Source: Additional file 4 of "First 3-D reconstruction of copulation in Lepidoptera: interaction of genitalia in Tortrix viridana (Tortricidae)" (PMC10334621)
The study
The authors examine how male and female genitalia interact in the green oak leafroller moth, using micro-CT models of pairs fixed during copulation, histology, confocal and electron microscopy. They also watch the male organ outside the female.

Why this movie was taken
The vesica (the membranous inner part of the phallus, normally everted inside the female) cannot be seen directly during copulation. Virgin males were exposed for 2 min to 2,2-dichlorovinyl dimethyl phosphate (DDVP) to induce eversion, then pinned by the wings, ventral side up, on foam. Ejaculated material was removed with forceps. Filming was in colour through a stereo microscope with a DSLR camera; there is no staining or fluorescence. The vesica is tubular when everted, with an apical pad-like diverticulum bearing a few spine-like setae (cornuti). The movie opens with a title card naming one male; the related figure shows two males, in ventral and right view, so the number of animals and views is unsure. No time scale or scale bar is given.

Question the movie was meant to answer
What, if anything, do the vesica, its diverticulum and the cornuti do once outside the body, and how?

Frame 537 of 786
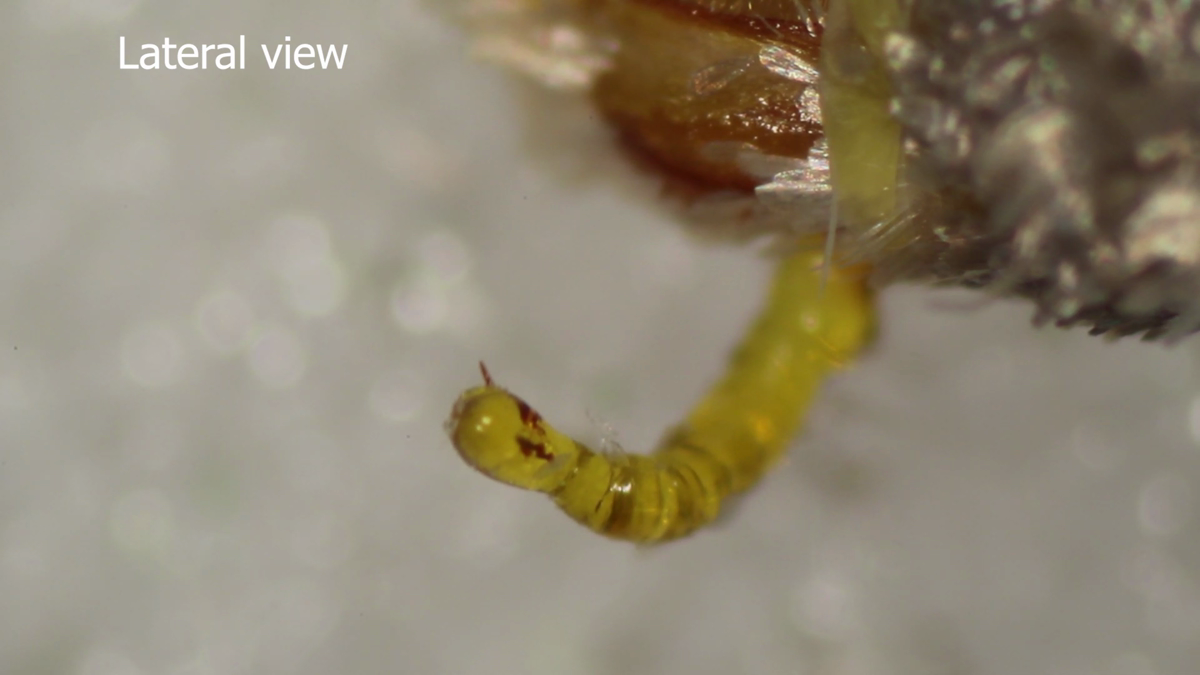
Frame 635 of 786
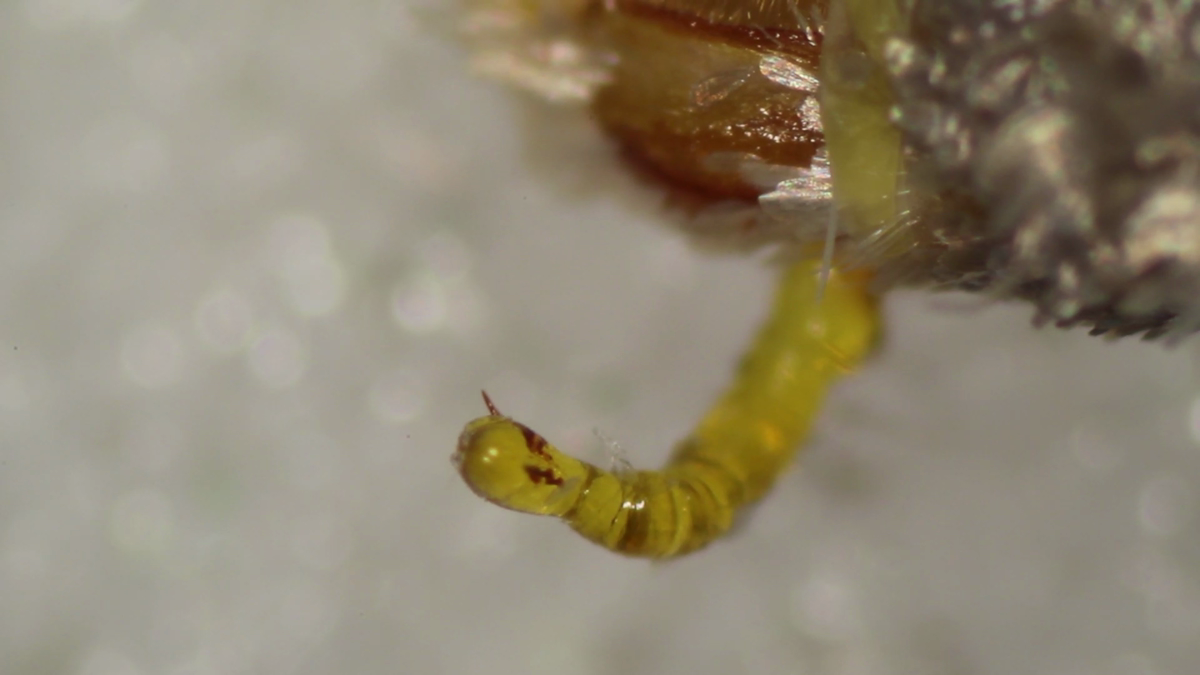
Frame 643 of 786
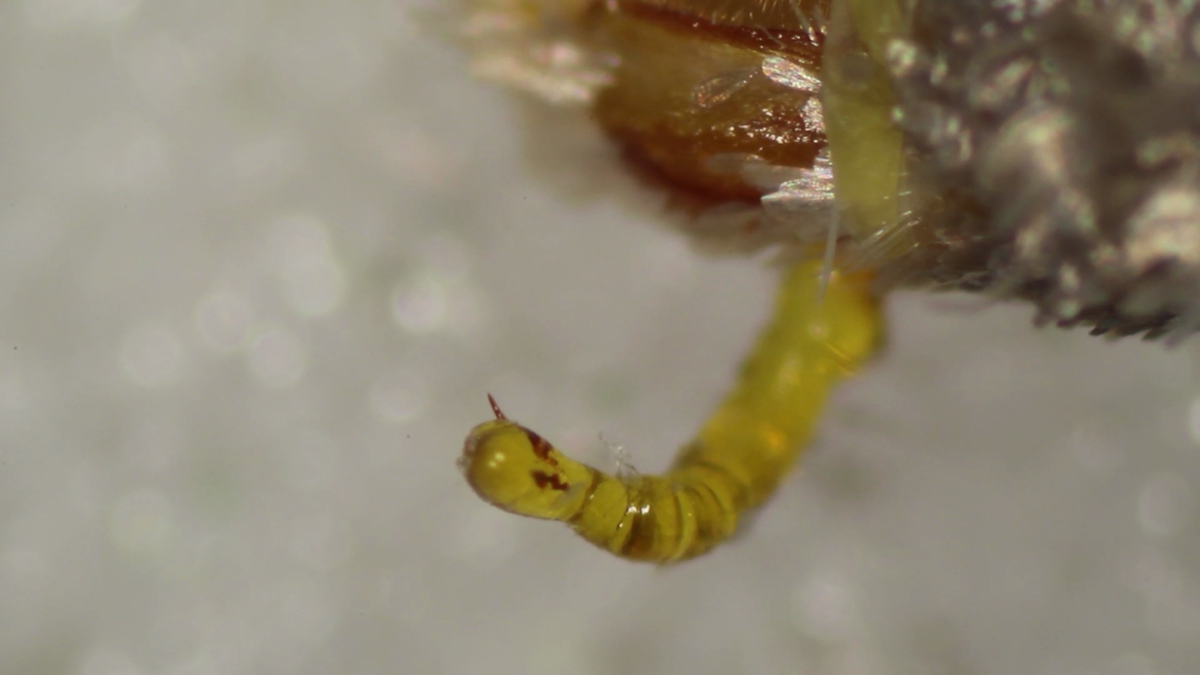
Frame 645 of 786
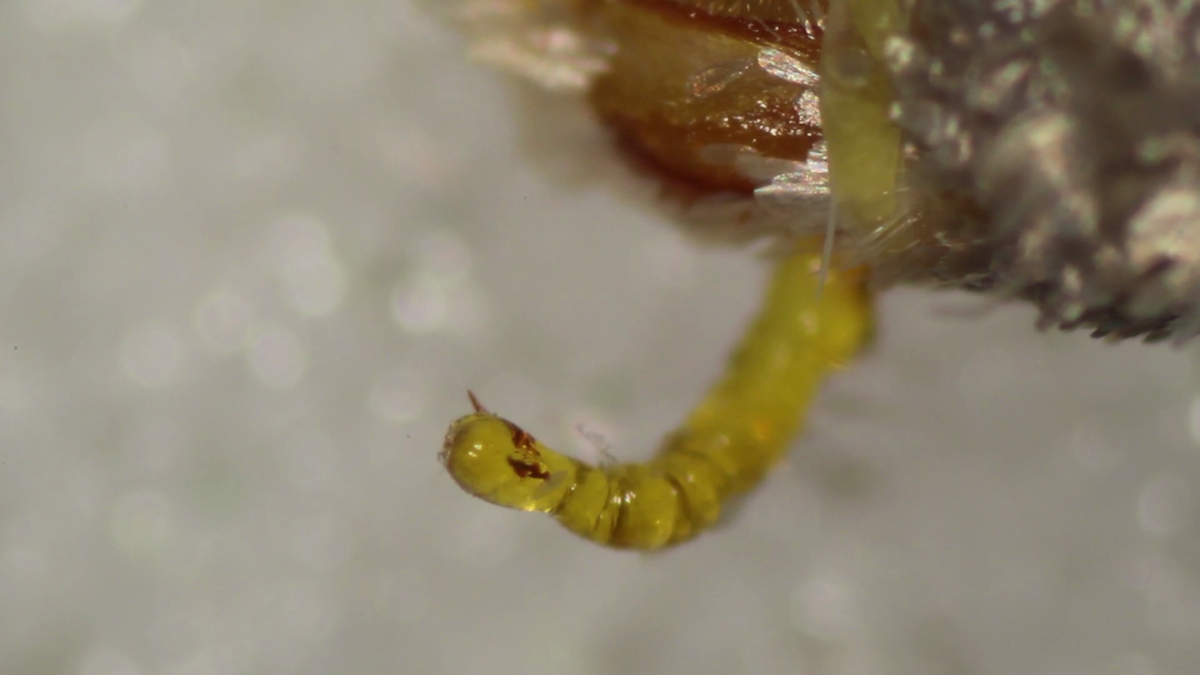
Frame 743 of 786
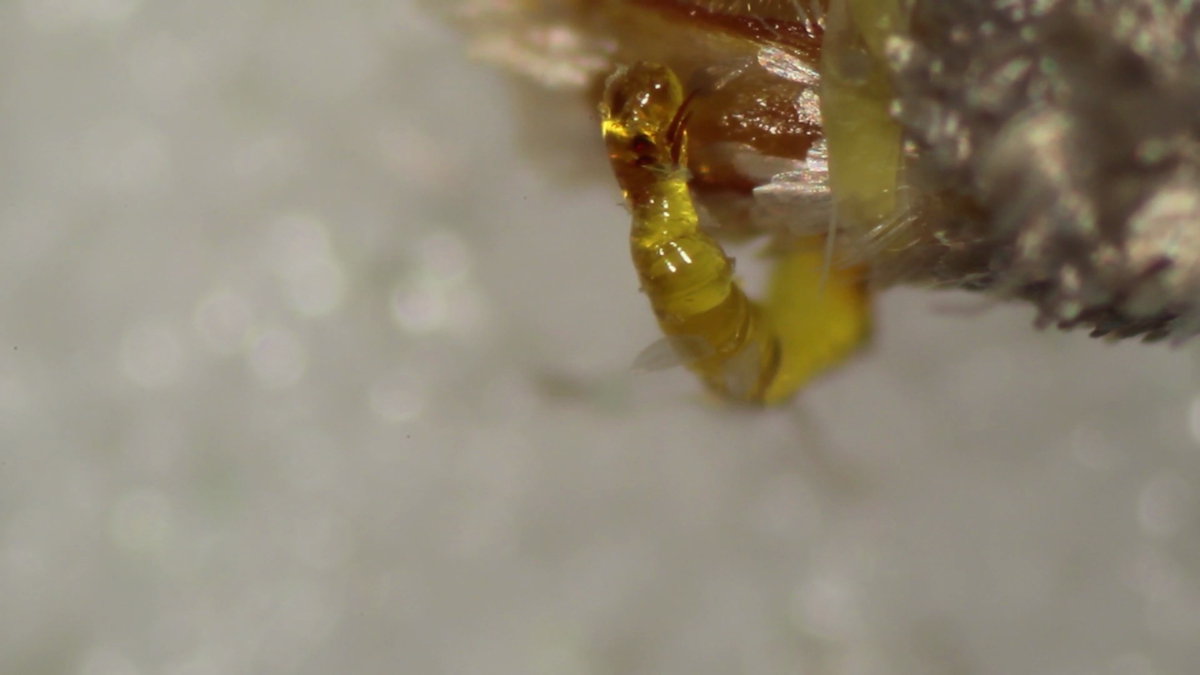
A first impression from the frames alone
The curl forms a moving pseudo-joint: the hinge travels rootward while the tube beyond it straightens. Seen: at rest (471, 561, 717) the distal tube is a smooth open arc. At full curl (516, 583, 673, 740, 743) the curvature is packed into one tight, folded hinge nearer the root, and the part beyond it becomes a nearly straight rod that overlaps the genital cuticle. The proximal part gets shorter as the distal part gets longer, and the root stays put. Inference: a pleated, fluid-filled tube could gather curvature into a migrating kink, by muscle pull on the inner side or by local buckling. A membranous organ would then have a joint whose position can change, and inside a female the tip could be levered at different depths. The background mentions a tubular vesica but no mobile hinge.

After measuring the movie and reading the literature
Moth organ's moving bend: probably a tilt effect
When this moth's everted male organ curls, its bend seems to slide toward the root, but marks stuck to its skin stay close to the fold in all four deep curls, so the same pleats bend each time and the stem behind them probably tilts out of the picture plane.

Two limits first. No second, simultaneous view exists, so tilt is inferred. And one test came out partly against the fixed-hinge reading: in 2 of 30 frames, both with the tube nearly open, the inner skin mark was 53 and 69 pixels from the bend.

The vesica is the soft, fluid-filled tube that a male moth everts into the female. In the lateral clip it rests as an open arc and repeatedly curls toward the animal's own genital cuticle. The first reader saw the bend slide rootward and proposed a joint whose position can change.

In the picture plane this is real. In 4 of 4 deep curls the inner bend closes from 175-180 degrees to 61-114 degrees, and its distance from the root falls from about 190 to 79-112 pixels, while the root stays still. Straightening of the distal part is clear by eye but weakly measured.

A travelling hinge must also move through the skin. A speck on the inner wall lies 11-22 pixels from the inner apex in 28 of 30 frames, across all four deep curls and a later re-curl, while the apex's distance from the root varies from 79 to 139 pixels. A scale on the outer side lies 19-43 pixels from the outer corner in 30 of 31 frames. The tube is about 100 pixels wide. The same pleats lie at the elbow in each curl. So, once folded, the bend is carried rootward with its own skin. Two results qualify this. The outer gap widens by 15-18 pixels as two of the folds tighten, allowing slight real rootward recruitment. And near rest the speck is about 70 pixels from the apex, a shift in the opposite direction, at angles where the apex is poorly defined.

Why does the stem look shorter? Root-to-speck distance falls from 262 to 91 pixels with little change in width. The distal arm overlaps the blurred stem, and hidden scales turn into view. The paper calls the bend dorso-lateral, so part of the motion should lie along the viewing axis. Tilt is favoured, but true shortening or withdrawal by the longitudinal muscle remains possible. Pressure and muscle action are untested.

The flexion is already reported and pictured. A bend that truly propagates is known from octopus arms. What is left as new is small: a nearly fixed bending zone in one treated male. Inside the female the fixed vesica lies fairly straight, so tip leverage at variable depth has no support.

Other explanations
(1) Kink migrating rootward through the skin by more than about a pleat: about 6%. For: projected root-to-apex falls from about 190 to 79 px; outer scale gap widens 15-18 px in C and D/E. Against: inner speck stays with the apex in 28 of 30 frames; outer gap constant in B until frame 585.
(2) Real shortening or withdrawal of the stem, hinge fixed in the skin: about 30% as the main cause of the shorter stem, and may add to tilt. For: longitudinal fibres run from the coecum penis to the distal vesica and are given a retracting role. Against: little change in width, which is not decisive.
(3) Passive buckling of an inflated pleated tube at its softest zone: about 40% as a mechanical description; compatible with the best explanation. For: bending concentrates in pleats. Pressure untested.
(4) Segmentation, splice or focus artefact producing the whole bend: under 2%; the bend is plain by eye.

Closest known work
Nearest: PMC10334621 (opened), same movie; reports and pictures the dorso-lateral bend. What is left as new is only the measured near-fixity of the bending zone. PMC12407467, Peridea anceps (opened at keyword passages): dichlorvos-treated moths, eversion and spine transfer; no bending hinge in those passages. PMC12022670, Moechotypa diphysis (opened at keyword passages): repeated endophallus expansions in a beetle; no migrating bend there. PMC5368235, octopus (opened at keyword passages): reaching by propagating a bend along the arm, the genuine case of what was proposed; skin marks here argue against it. PMC5294567, bushcricket titillators (abstract only): rhythmic sclerotised parts inside the female.

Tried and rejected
Centreline curvature alone was rejected as decisive: its peak often jumps to a spurious maximum near the root (about 60 px), and the tip is lost over brown cuticle in deep frames. In nearly straight frames the automatic outer corner lands near the root and was ignored. Stem focus as a depth cue was uninformative. Specular highlights were rejected as landmarks. The outer scale in curl A is weak (template on the rim). Speck positions at rest come from chained templates and may drift. My first draft said the speck stayed with the apex in every frame compared; the added test of curl B and re-curl E found 2 exceptions in 30, and the claim was narrowed. A check returned nothing and was rerun as; a check failed on import.

